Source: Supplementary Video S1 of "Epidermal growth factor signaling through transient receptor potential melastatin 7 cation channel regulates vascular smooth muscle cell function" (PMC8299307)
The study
The authors work mainly on vascular smooth muscle cells from rats, mice and humans. They ask whether and how epidermal growth factor (EGF) and its receptor are connected with TRPM7, a protein that is both a cation channel (permeable to magnesium, calcium and zinc) and a kinase. Some imaging is done in HEK-293 cells, a human embryonic kidney cell line.

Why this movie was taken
It is a live-imaging test of TRPM7 location during EGF treatment. HEK-293 cells were transiently transfected with wild-type mouse TRPM7 tagged with yellow fluorescent protein (shown in green), so the green signal reports where the tagged TRPM7 is. Cells received EGF at 50 ng/ml and were filmed on an inverted epifluorescence (widefield) microscope, excitation 490 nm, emission 535 nm. There is one panel and one channel, with no separate membrane or nuclear marker. The methods give 15 min of recording, while the results text mentions 10 min; the frame interval, the exact moment of EGF addition relative to the first frame, and the scale are not given.

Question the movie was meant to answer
Does the distribution of tagged TRPM7 within the cells change or stay the same during EGF treatment?

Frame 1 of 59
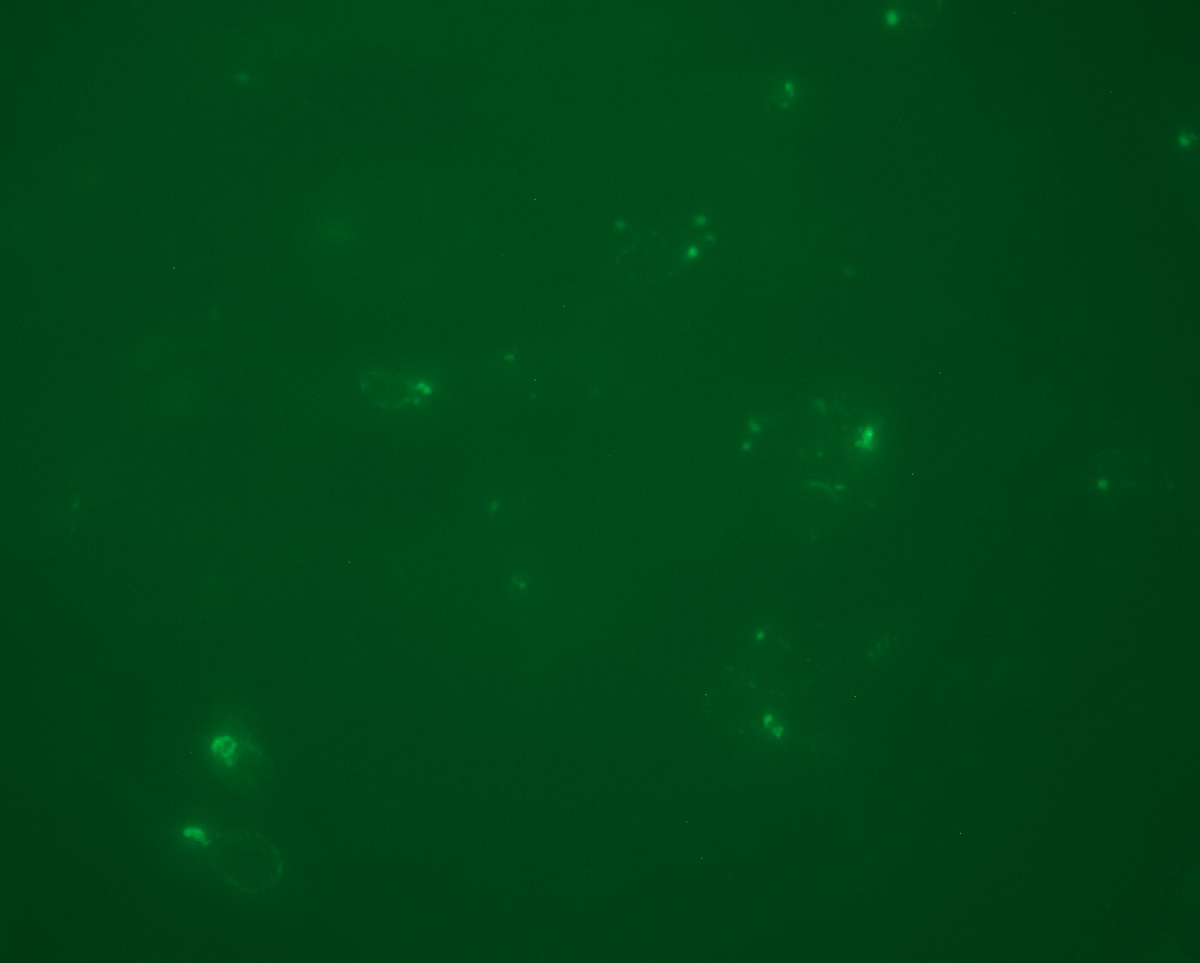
These HEK-293 cells are making TRPM7, a tetrameric channel fused to its own kinase, from a transfected plasmid, and the YFP tag shows where that protein sits. From other work, TRPM7 is synthesised in the ER, passes through the Golgi and works partly at the plasma membrane, admitting Mg2+, Ca2+ and Zn2+, while much of it stays in intracellular vesicles. EGF binding makes its receptor dimerise and autophosphorylate within seconds to minutes, launching kinase signalling and receptor endocytosis. The experiment asks whether that also moves TRPM7, for instance toward the surface or into endosomes.

In this frame the tagged channel is mostly in internal stores: scattered cells hold one or a few compact bright clusters plus weaker puncta, and no cell has a strong continuous surface outline. In one cell a bright cluster lies beside a faint ring, which fits a Golgi-like or perinuclear pool next to nuclear envelope/ER, though the ring could also be a cell edge. Bright clumps may partly reflect overexpressed protein held up in the secretory pathway or in lysosomes. Widefield haze could hide a thin membrane pool, and because the time of EGF addition is unknown, this is a starting reference and not a certain pre-EGF baseline.

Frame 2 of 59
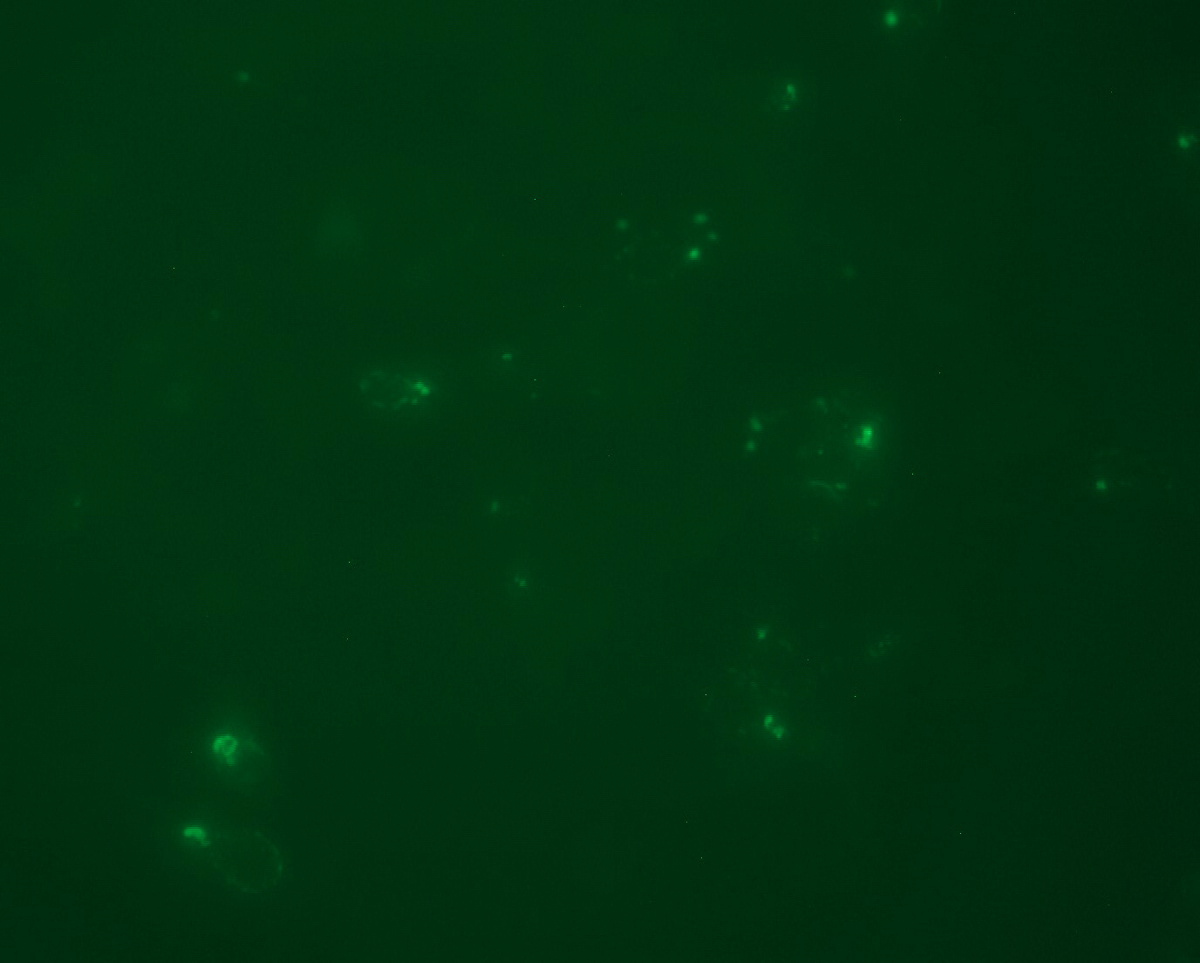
The cells keep tagged TRPM7 in the same internal compartments over this interval. The large juxtanuclear clusters, the short curved element in the multi-punctate cell and the faint ring beside one cluster all persist, and no new surface outline appears. A few smaller puncta shift by less than about their own width, and not all in the same direction, which fits vesicles jostling locally or a slight change in focus or cell shape; it is not directed transport to or from the surface.

The diffuse signal drops by a little over a quarter across the whole field, including between cells, while the clusters keep their own brightness above it. A weaker lamp would have dimmed the clusters too, so this probably reflects less fluorescence in the medium, for instance if solution was added or exchanged; whether that was the EGF cannot be told. Because the loss also occurs outside cells and the clusters gain little, it should not be read as cytosolic TRPM7 being recruited into vesicles. With the haze lower, a strong surface pool still does not emerge, though a thin one remains possible. One short step cannot yet separate a lack of EGF response from a slow one.

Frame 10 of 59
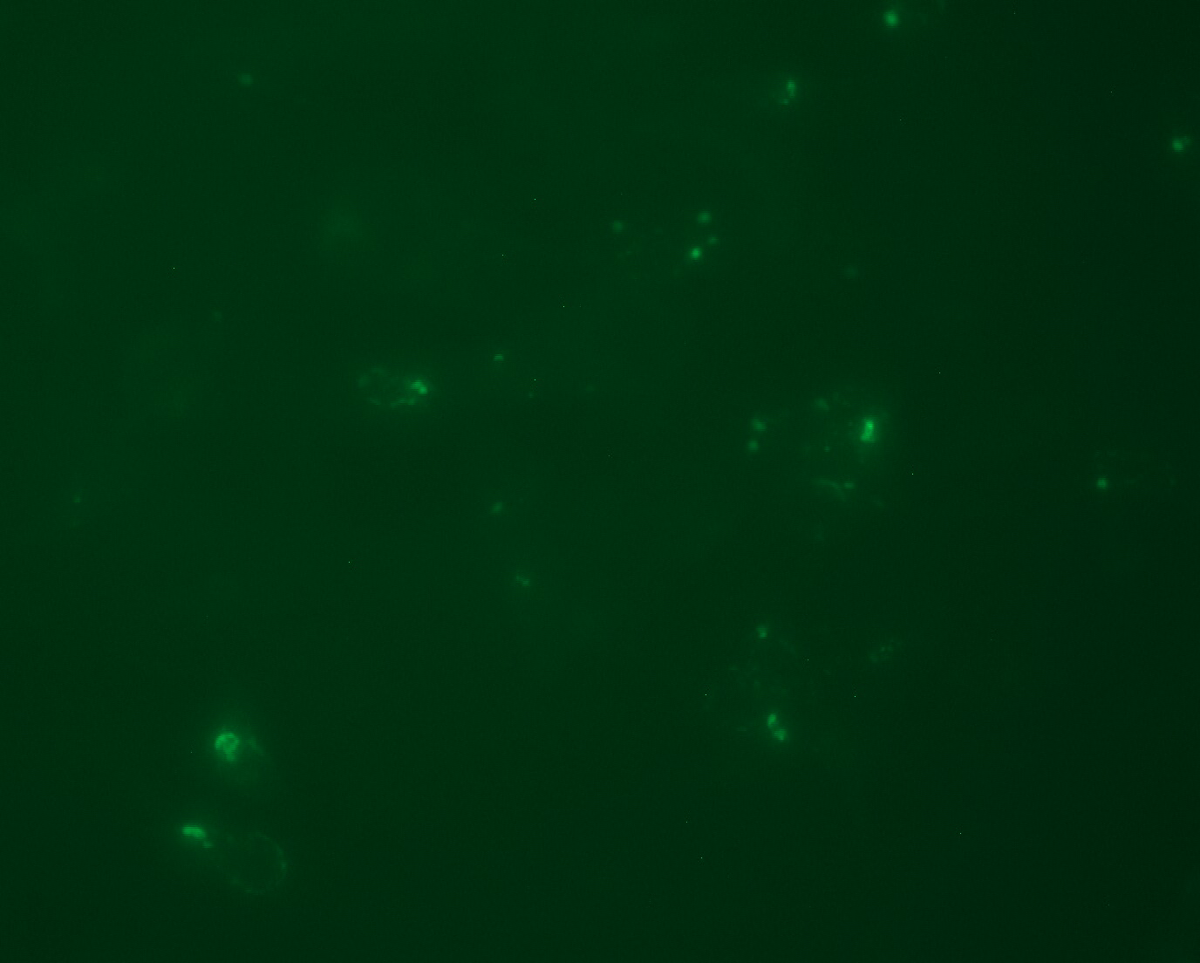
The cells still hold tagged TRPM7 in the same internal compartments, but those compartments are slowly being shuffled and reshaped. In the multi-punctate cell the bright cluster draws in a side lobe and elongates slightly. The curved element below it bends a little more but stays smooth, with a separate bright punctum lying beside its end, so it looks like a flexing tubule with a neighbouring vesicle. Next to the faint ring, a small companion that was continuous with the bright cluster's tail begins to pull away on a thinning neck, as if a lobe of one organelle were being drawn out.

Elsewhere, puncta creep by about their own width or less, some in opposite directions even within one cell, so stage drift alone cannot explain it. If the frames evenly span the 10–15 min recording, this interval is one to two minutes. Motor-driven vesicles in other cells can cross much of a cell in that time, so this creep more likely reflects tethered organelles carried by small changes in cell shape. The ring persists without brightening, and no surface outline or burst of new peripheral puncta appears. Large-scale TRPM7 redistribution is therefore not evident so far, though exchange of small, dim vesicles would be missed.

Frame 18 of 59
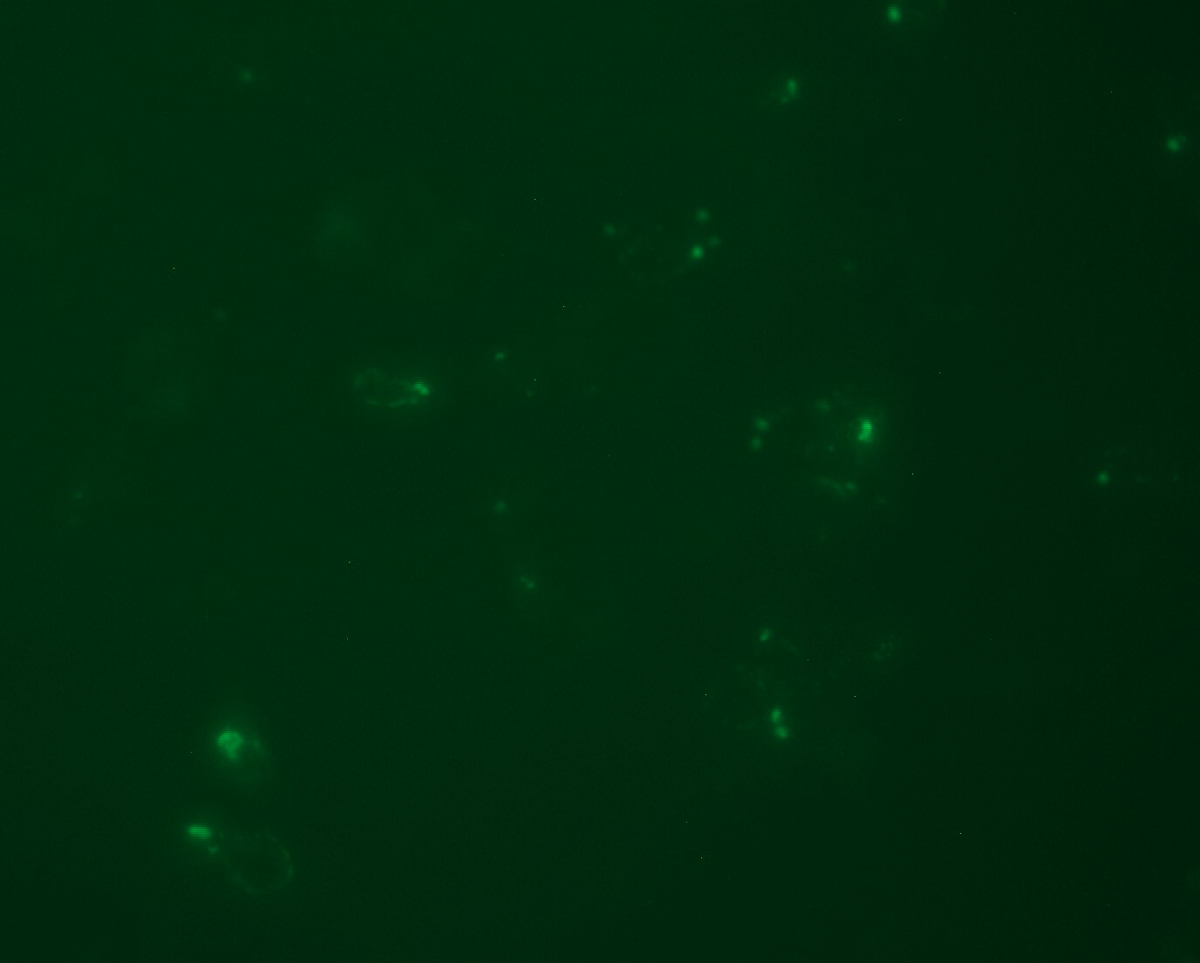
The cells keep TRPM7 in its existing internal pools, while one of them comes apart into two visible bodies. Beside the faint ring, the small companion now stands clear of the bright cluster, with a dim gap where the neck had been; a lobe may have pinched off, or a connecting tubule may have become too thin to see. The cluster and the ring move together by a small, similar amount, which suggests they belong to one cell or to two attached cells. Another cell also has a cluster at one end of a faint, beaded oval, and this repeated pairing modestly favours a Golgi-like pool beside nuclear envelope/ER, though without a marker a cell edge remains possible.

Within cells, the movement is local. The paired bright bodies in one cell pivot about each other and look slightly better separated, and one outlying punctum in another creeps away from its neighbours. The hollow-looking cluster appears more filled, but fine detail begins to soften in several cells at the same time, so loss of focus explains this better than organelle remodelling. The puncta show no coordinated outward or inward flow, and no surface outline builds up. If EGF is already acting, it has not visibly relocated the main TRPM7 pool, but exchange through a dim membrane fraction would escape this view.

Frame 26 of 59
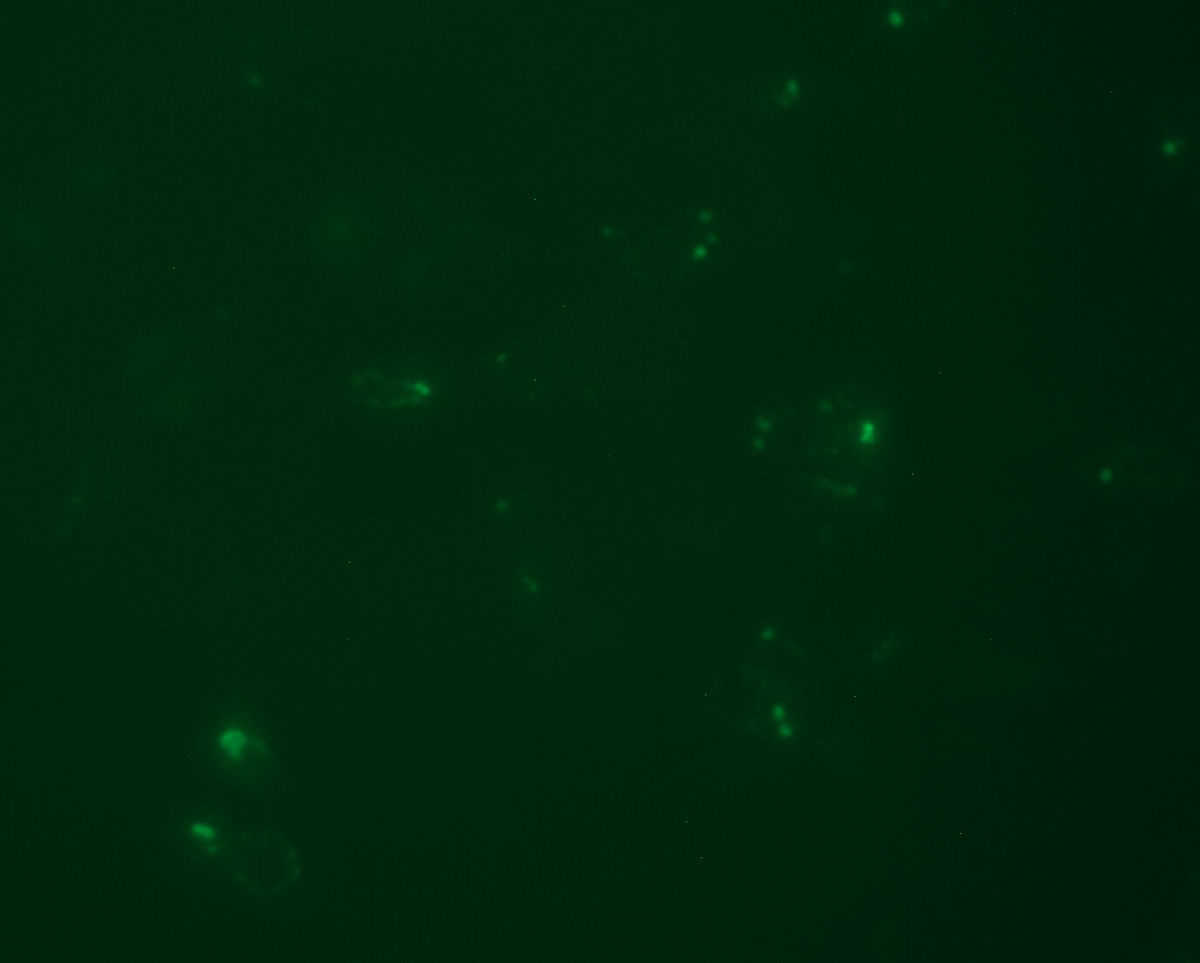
The cells still keep tagged TRPM7 in the same internal pools, nearly halfway through the recording. Most clusters move slightly in one shared direction, which fits whole-sample drift. A few puncta go the other way, including an outlying one that separates a little further from its neighbours, so some local organelle or cell-shape movement remains.

In the multi-punctate cell, the curved element straightens and the bright punctum that had lain beside it now sits on its end, so that together they look like a rod with a knob. The vesicle may have docked on the tubule, or the two may simply overlap in projection; the softening of detail across the field hides whether they touch.

From other work, EGF-bound receptor is found in small EEA1-positive early endosomes within several minutes (PMC5546484). If a large surface pool of TRPM7 were carried in with it, new peripheral puncta might be expected; none are evident, nor does a surface outline build up. Because EGF timing is unknown and any surface pool was dim from the start, this weighs against bulk relocation but not against small-scale exchange or altered channel or kinase activity.

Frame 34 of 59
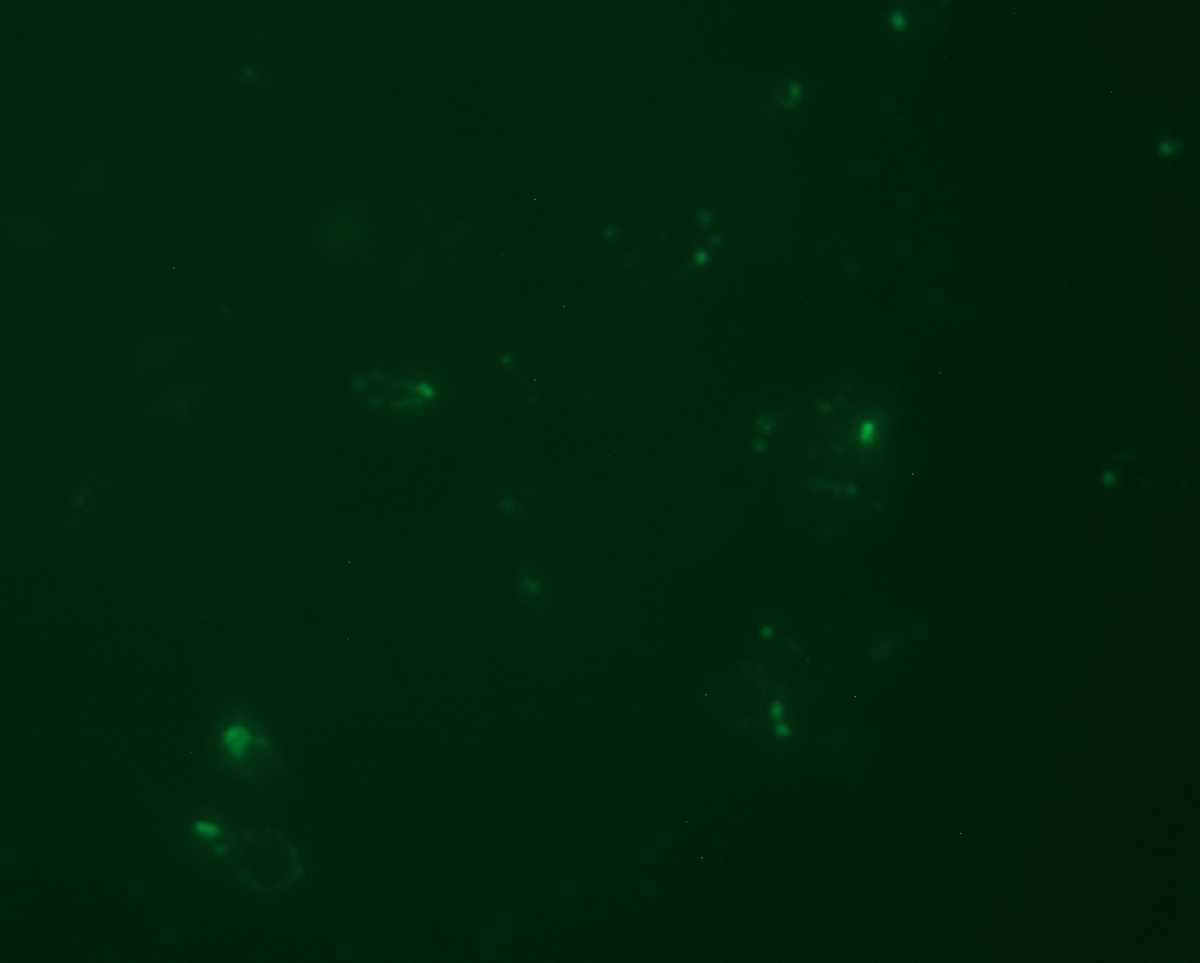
The cells still hold tagged TRPM7 in the same internal pools just past the midpoint of the recording, with only slow local rearrangement. In the three-punctum group, the brightest punctum creeps away from its neighbours, which barely move. Beside the faint ring, the bright cluster and especially its small companion edge toward the ring, which shifts less. These parts are therefore not rigidly locked together, as their earlier joint shift might have implied. A Golgi-like or endolysosomal body sliding along a nucleus could do this, as could two touching cells changing shape.

Neighbouring cells shift in different directions, so stage drift alone is insufficient; slow cell-shape change probably contributes. Several dim puncta blur while bright ones persist, which fits a focus change better than TRPM7 loss.

No surface outline or new peripheral puncta emerge. This extends the evidence against bulk relocation, though it does not test whether EGF alters TRPM7 activity or a small surface fraction.

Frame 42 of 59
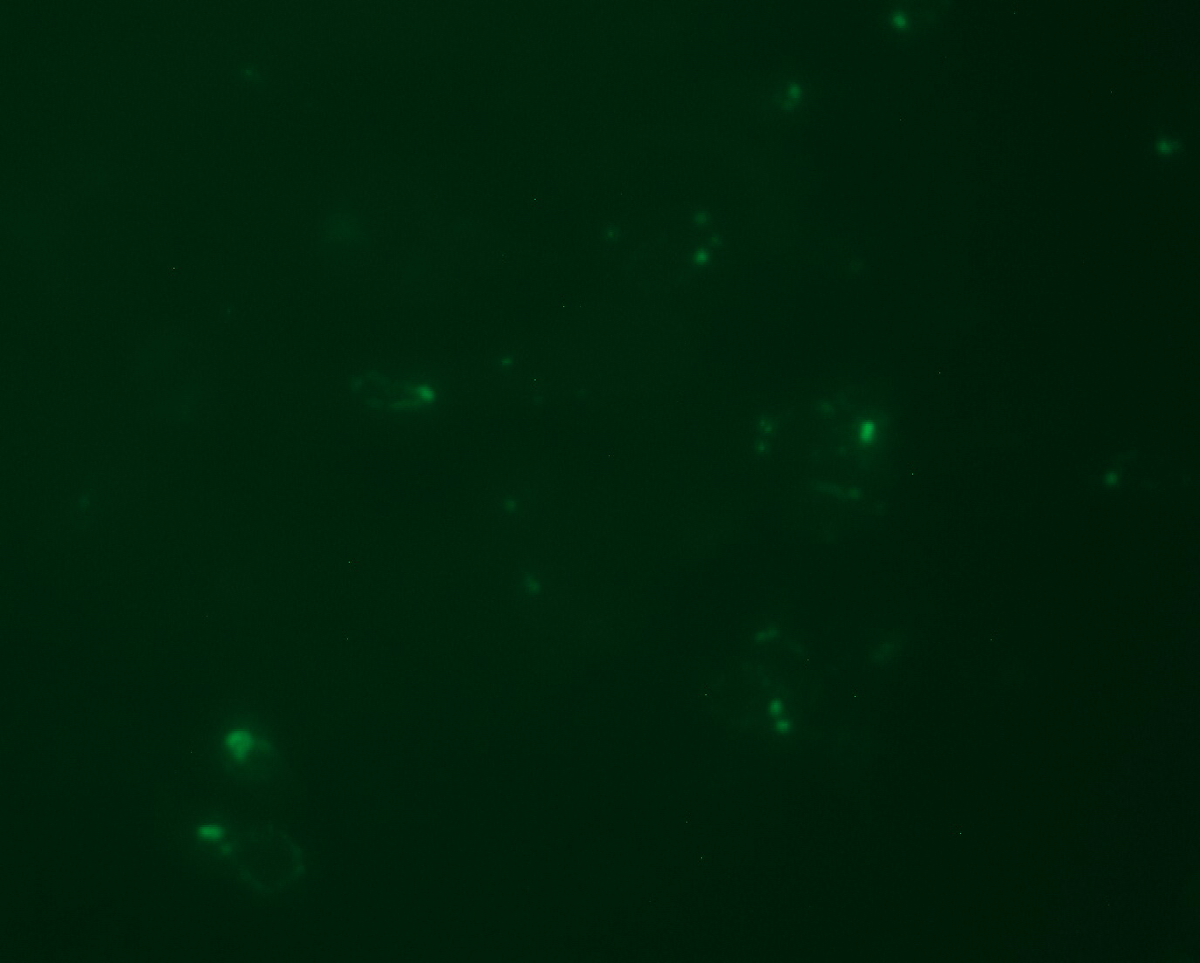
The cells still keep most tagged TRPM7 in its established internal pools, but one organelle changes form. In the cell with paired bright bodies, the separate punctum goes from a compact spot to a slanted, two-lobed streak about midway through the interval and stays that way. Its peak falls by about two-fifths while its total signal is roughly kept, so the TRPM7 is spread out and not lost. The pair stays about as sharp as before, so a whole-field focus change alone is unlikely. The punctum had already shown two unequal lobes earlier, before rounding up, so a two-lobed body turning, or two touching vesicles moving apart, is at least as likely as an endosome newly tubulating or dividing. In a neighbouring group another uneven body also resolves more clearly into two spots. Neither change can be assigned to EGF without untreated cells.

Beside the faint ring, the bright cluster and its companion again creep toward the ring, whose far side barely moves, and the cluster turns slightly so that it points less at its companion. This continued approach supports slow repositioning of an organelle or of a touching neighbour, rather than rigid drift.

No surface outline or new crop of peripheral puncta appears. Organelles are therefore dynamic without visible bulk TRPM7 relocation, though small or dim exchange remains untested.

